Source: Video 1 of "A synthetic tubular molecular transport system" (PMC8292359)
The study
The authors build hollow filaments from DNA-origami "barrel" subunits (each about 64 nm long, inner diameter about 15 nm), enclose a rod-like DNA "piston" (about 40 nm long) in some of them, and cap both ends. They use single-molecule fluorescence to examine how the pistons behave inside. This is a cell-free system of synthetic DNA.

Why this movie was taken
It is the overview example of a whole field after the piston-release step. Capped filaments are fixed to a PEG-coated glass surface by biotin-neutravidin. Invader DNA strands were added to unlink pistons from their docking sites, in buffer with 1 M NaCl and an oxygen scavenger. Filaments carry Cyanine-5 (red, 10 dyes per barrel); each piston carries 8 Cyanine-3 dyes (green). A filament may hold no, one or several pistons. It is a single panel of merged TIRF channels, about 50 x 50 µm, described as real-time; the general protocol gives 10 frames per second per channel. The exact duration is not stated, no clock is printed, and some file frames are duplicates.

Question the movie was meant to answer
After the release treatment, what do the green piston signals do over time relative to the red filaments, and does this differ between filaments?

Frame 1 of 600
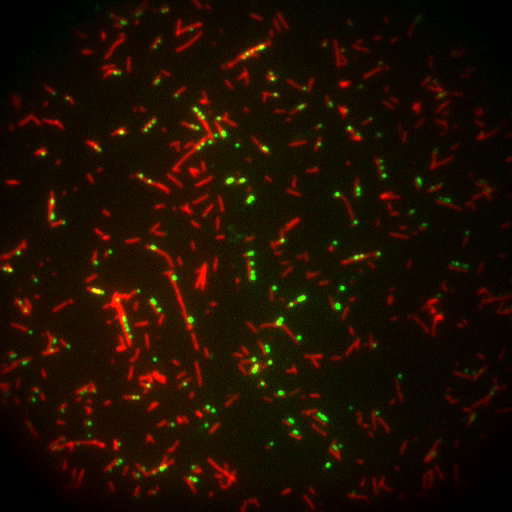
This cell-free system is a synthetic one-dimensional track. DNA-origami barrels stack end to end into hollow Cy5-labelled filaments, and some of these enclose Cy3-labelled DNA pistons that caps should keep from leaving. Each piston starts out tethered to a docking site by base pairing. The invader strands should take over that pairing by strand displacement, leaving the piston held only by the bore. No motor or fuel is present, so a freed piston should move by thermal motion alone, back and forth along the axis. The 1 M NaCl screens repulsion between the DNA surfaces, and the scavenger slows bleaching.

Most filaments here are about 0.5 to 1.2 µm long, roughly 8 to 20 barrels, with a minority of several micrometres, and about half carry no visible Cy3. Others hold one piston spot or a row of several, and a chain of about 10 µm, possibly several filaments end to end, carries three well-separated Cy3 signals. Pistons sit both at filament ends and mid-length. Each is far smaller than the diffraction limit, so elongated Cy3 patches probably contain several. Cy3 spots without visible Cy5 may be in short or dim filaments, or stuck to the glass.

A single frame cannot separate released pistons from docked or jammed ones; that requires displacement along a filament that itself stays still.

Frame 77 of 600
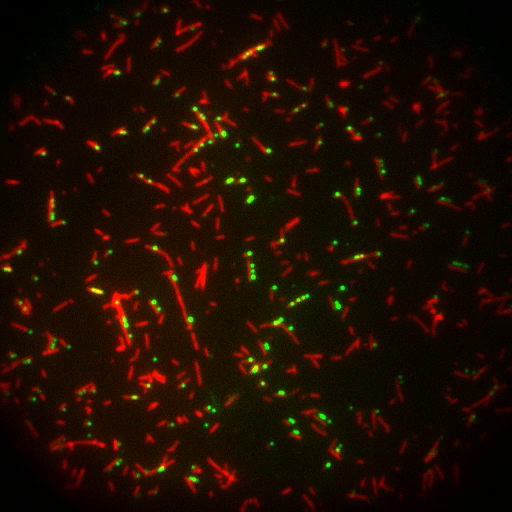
Some pistons are now clearly free: they shift along filaments that stay fixed to the glass, so the Cy3 motion is transport within the track. On the branched filament, one piston starts near the tip of an arm and travels about 1.5 µm inward by frame 40, steps partway back, then ends about 1.2 µm closer to the junction. Such reversals fit thermal diffusion, as expected without a motor. A short filament nearby began with a merged Cy3 patch that resolves into a row of separate spots, supporting the idea that elongated patches hold several pistons. Spacing also changes within a neighbouring filament's column of pistons. On the long chain, the upper signal opens into two spots and the middle one repeatedly splits by up to about 0.7 µm and closes, so each probably holds two pistons, at least one of them mobile. The bore is probably too narrow for pistons to pass, so each would limit its neighbours' range.

Other signals stay put to within a few tens of nanometres: the chain's lower one, bright enough to hold several pistons, and the one at the upper end of a curved filament. They may still be docked, jammed at barrel defects or stuck to glass. The spot at the curved filament's other end hops about 0.23 µm sideways and back around frames 25 to 33. That step runs off the filament's axis, so this piston may sit in a short separate filament touching the tip. Release therefore looks incomplete, though crowded pistons could also appear still.

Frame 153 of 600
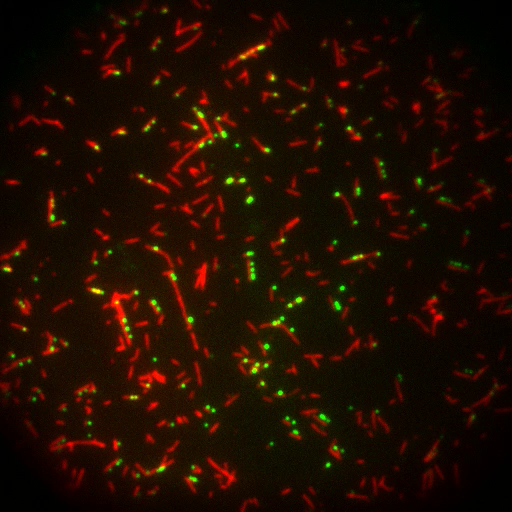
Released pistons keep diffusing along their fixed filaments, and in crowded filaments this shows up as repeated regrouping. The short filament that held a row of separate pistons now shows a brighter spot mid-length and one weaker neighbour. Its pistons probably drifted within the diffraction limit of each other, since bleaching alone would not brighten the remaining spot. Elsewhere the reverse happens: the elongated patch on the thick filament left of the long chain becomes distinct spots, and another patch beside the angled filament splits in two. A nearby pair separates, then merges again. Such reversible changes fit independent thermal motion better than lasting attachment, although brief sticking remains possible.

The middle signal on the long chain splits and closes again many times, each opening lasting only a few frames, so its two pistons exchange rapidly between resolved and unresolved spacings rather than separating for good. The chain's lower signal and the curved filament's upper one still hold position, which keeps incomplete release or jamming plausible for them. The spot at the curved filament's other end is nearly still in this interval, apart from a single-frame hop near frame 150.

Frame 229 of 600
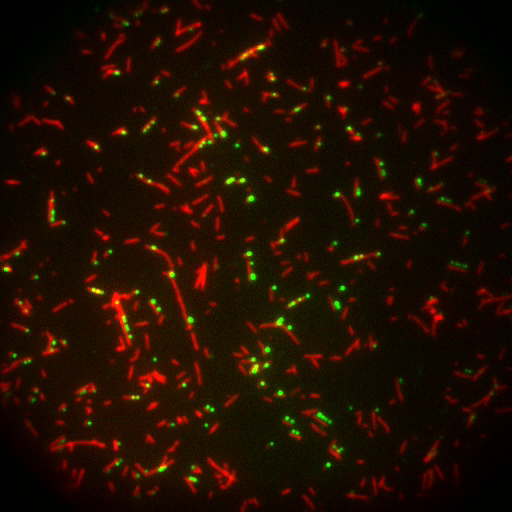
Pistons that came together are separating again, which supports single-file thermal diffusion over lasting attachment. On the short crowded filament, the bright mid-length signal spreads back into a row, with one piston reaching the far end while others stay near the opposite end. This re-splitting supports the earlier reading that the bright spot was several pistons closer together than the diffraction limit. The outermost piston at that opposite end dims abruptly near frame 203 without moving, as expected if some of its eight Cy3 dyes bleach while the piston stays. A compact patch on a filament farther down likewise opens into several spots.

Elsewhere the pistons crowd together: the lower ones in the column filament gather at its end, probably against the cap, and the pair beside the branched filament's junction merges. The piston on that filament's arm moves inward, out by about 1.3 µm by frame 203, and back in again, so it shows no sustained direction.

The spot at the curved filament's lower tip now switches back and forth between two positions about 0.23 µm apart, so it is not arrested; it looks confined to a very short track or two neighbouring sites. The long chain's lower signal and the curved filament's upper one still show no clear travel. Long immobility beside active neighbours fits docking, jamming or surface sticking better than slow diffusion.

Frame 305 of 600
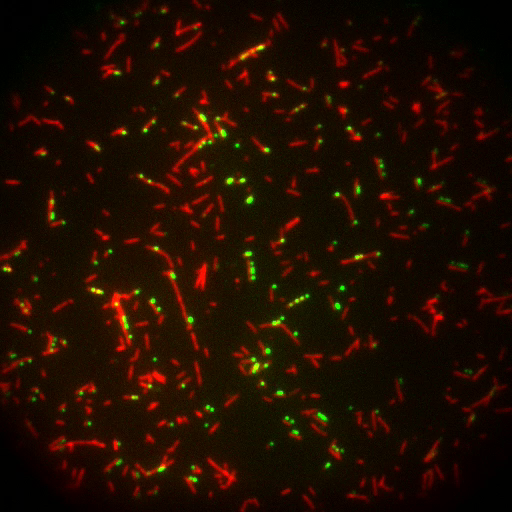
Released pistons remain mobile and stay within their tracks, so neighbours share the available length without settling into one arrangement. On the short crowded filament, the pistons split into groups near opposite ends, leaving the middle empty, then respread into four spots about 0.6 µm apart. This filament therefore holds at least four pistons, and their persistence suggests that its ends are not leaking. The column filament's clustered lower pistons also spread into a row, so their gathering at its end was temporary crowding rather than capture there.

The opposite happens elsewhere: separate pistons on the thick filament partly merge, and the row on the lower filament closes into a compact patch. Such mixed changes fit independent thermal motion better than a shared drift or flow. The branched filament's arm piston ends nearly 1 µm farther outward, while the long chain's lower piston again shows no clear travel, so mobility still differs between pistons.

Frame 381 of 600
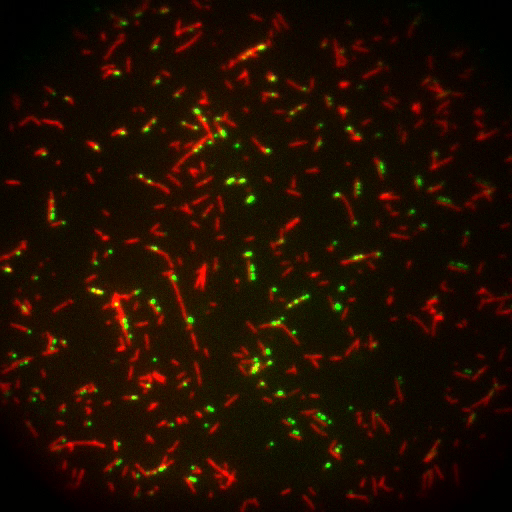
Released pistons keep shuffling in single file within fixed filaments, and their arrangements recur rather than progress. In the column filament, the lower pistons close into a merged patch, reopen into an evenly spaced row, then bunch again. The short crowded filament's pistons regroup with some near one end, then respread along its length. None of these pistons disappears, so they appear to remain confined. The long chain's middle pair again splits and rejoins several times, while the chain's lower signal still holds position.

In the branched cluster of filaments in the upper half, a bright merged signal fans out toward its filament's tip near frame 361. Most of it ends about 0.8 µm farther out, while one piston stays behind, so this signal too was a group. By contrast, the branched filament's arm piston sits at one outer position for about 30 frames, slips some 0.8 µm inward near frame 350, and is back within about ten frames, settling at the same place before starting inward again. Returning to one spot suggests a preferred site, such as a shallow trap or a bore irregularity, from which thermal motion can still free it. Short immobility alone therefore does not prove that a piston was never released. Brief faint Cy3 hazes off the filaments are probably unbound material diffusing in solution, whose source cannot be identified here.

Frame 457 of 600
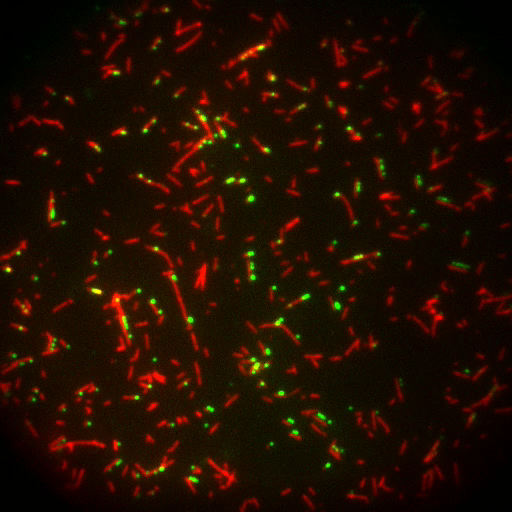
Freed pistons keep exploring their tracks, and some that looked parked have moved again, so pausing is reversible for at least these. The branched filament's arm piston, which had dwelt at an outer site, makes an excursion of roughly 0.6 µm farther inward, returns, and ends about 0.5 µm beyond where it began the interval. In the upper cluster, most of the pistons gathered toward the filament tip move back inward by just under 1 µm, leaving one farther out, which argues against permanent capture there, whether by a cap or by sticking.

The short crowded filament's pistons draw into two groups, respread into a row of four, then gather near one end, leaving one spot near the other. That lone piston keeps its place but dims abruptly by about a third near frame 443, so it probably lost some of its Cy3 dyes rather than leaving. Repeated respreading suggests the gathering is chance crowding rather than irreversible aggregation. The long chain's middle pair separates and rejoins several times.

The chain's lower signal and both spots on the curved filament hold position in this interval. For the two that have never moved, the chain's lower signal and the curved filament's upper one, docking, jamming or surface sticking remains plausible, but these frames cannot tell which.

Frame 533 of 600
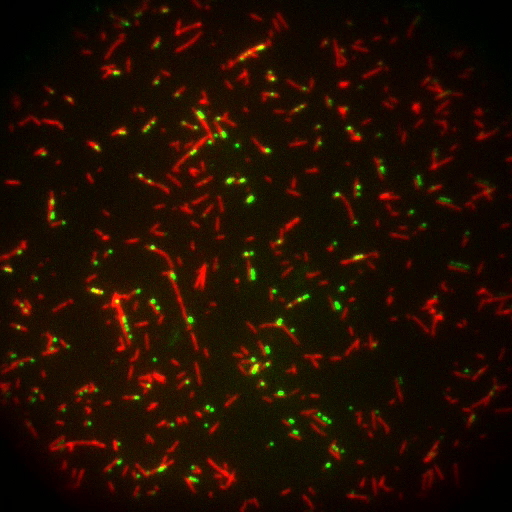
Freed pistons are still redistributing late in the recording, now mostly from merged groups into rows, as expected if crowding never becomes lasting attachment. The short crowded filament keeps most of its pistons near one end for almost the whole interval, then they spread back toward mid-length, with the dim piston still last in line at the other end, as single file requires. Patches on the thick filament and the lower filament also open into separate spots, while the column filament's lower pistons do the opposite and bunch at its end. Opposite changes in nearby filaments argue against flow or a field-wide change.

The uppermost signal of that column splits across the column's axis, so these pistons probably sit in a separate short filament. The branched filament's arm piston rests about 20 frames at its outer site, crosses some 1.5 µm inward by frame 525, and steps partway back, ending about 0.8 µm inward of where it began the interval. On the long lower arm of the upper cluster, two pistons both move more than 1 µm outward from the junction, merge on the way, and end close together.

The long chain's lower signal and the curved filament's upper one remain in place, and its lower spot makes only one two-frame hop, so mobile and immobile populations still coexist.

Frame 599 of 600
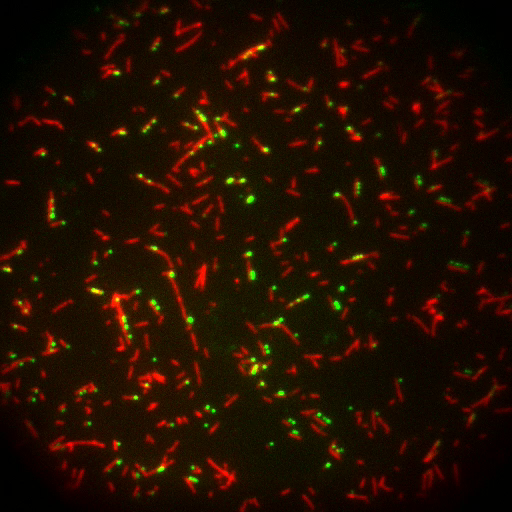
Freed pistons are still diffusing as the recording ends, and many arrangements continue to form and dissolve. The branched filament's arm piston lingers for over 20 frames at the inner turning point where it had paused before, then finishes over half a micrometre farther out. The short crowded filament's pistons shift between a row of four and less evenly spaced groups. The column filament's lower pistons open into a row between about frames 539 and 566, then stay mostly bunched at its end, while the separate pair above them merges. In the upper cluster, the two pistons of the long lower arm separate from about 0.3 to 1.1 µm: the outer one stays put and the other moves back toward the junction.

The long chain's middle pair keeps separating and rejoining, but the chain's lower signal and the curved filament's upper one still hold position. Across the recording, invader-treated filaments therefore differ. Most Cy3 signals move measurably, some by excursions of up to about 1.5 µm bounded by ends, neighbours or traps, while roughly one in eight never shifts and is perhaps docked, jammed or stuck. The lack of sustained direction supports passive one-dimensional motion. The arm piston's early spreading gives about 0.01 µm² per file frame, or about 0.1 µm²/s if each file frame is one 0.1 s exposure, but its repeated pauses at the same places make this hopping between preferred sites rather than smooth free diffusion. How often release itself failed cannot be read from the still signals alone.

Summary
Hollow DNA-origami filaments act as one-dimensional tracks. Invader strands should displace a piston's docking strands, leaving it to thermal motion, confined by the bore, caps and neighbours. From frame 1, about half the Cy5 filaments carried no visible Cy3, while others held one piston or several. By frame 77, some pistons were shifting along filaments fixed to the glass. Through frame 599, one arm piston of the branched filament moved back and forth over a range of about 1.5 µm. One crowded short filament repeatedly regrouped its pistons: mostly merged at frame 153, a row of four at frame 305, bunched near one end at frame 457, spread again by frame 599. Pistons paused and resumed, and no sustained direction appeared. No piston in the filaments followed closely vanished, although the crowded filament's end piston dimmed in two abrupt steps near frames 203 and 443. The lower signal of the long chain and the upper one on the curved filament never moved, while the spot at the curved filament's other end hopped between two positions about 0.23 µm apart. No clock or duration is given, so I use frame numbers. No repeated frames were found; if each is one 0.1 s exposure, the recording lasts about 60 s.

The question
After invader treatment, most piston signals move back and forth along stationary filaments, merging and separating while staying within their tracks. Of about 120 bright Cy3 signals, about 90 shifted clearly and 16 stayed within about 20 nm; the rest were intermediate. Movements in different filaments were uncorrelated, unlike the cyclic, back-and-forth driven motion in one of the paper's electric-field movies, so flow or drift does not explain them. Frames 1, 153, 305, 457 and 599 show the crowded filament's rearrangements and the arm piston's excursions beside the unmoving signals.

The movie answers clearly that mobility exists and varies. It answers only partly why: it has no untreated control, so it neither proves that the invader caused release nor separates docking from jamming or surface sticking. In another interlocked DNA-origami system, a ring on an axle, strand displacement did switch the ring from localized to mobile (PMC4980458), which makes the same cause plausible here. Cy3–Cy5 misregistration, growing from about 0.1 to 0.5 µm across the field, also weakens assignment of some spots to filaments.

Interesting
1. *Uneven loading.* One roughly 2 µm filament holds at least four pistons while other filaments appear empty. Loaded barrels may assemble together, or loading may vary between filaments. The unevenness is clear, the cause a guess. Test: compare counts per filament, by bleaching steps, with a length-corrected Poisson model.

2. *Bunching near one end.* The crowded filament's pistons stayed near one end from about frame 442 to 530, then respread; the column filament's also bunch at its end, mostly from about frame 570 onward. This could be chance, a sticky end, or weak piston attraction in high salt. Low confidence. Test: compare positions and spacings with a model of non-passing rods, then vary salt and piston-end chemistry.

3. *Preferred sites versus permanent arrest.* The arm piston paused for up to about 30 frames and returned to the same two places about 1.1 µm apart, longer than a random walk built from its own steps would usually stay. The inner place may be an end or barrier, the outer one a bore defect or barrel joint that binds briefly. Failed release may explain the permanent arrests. Good confidence that the behaviours differ, low on the causes. Test: map pause sites in long single-piston tracks, then add more invader.

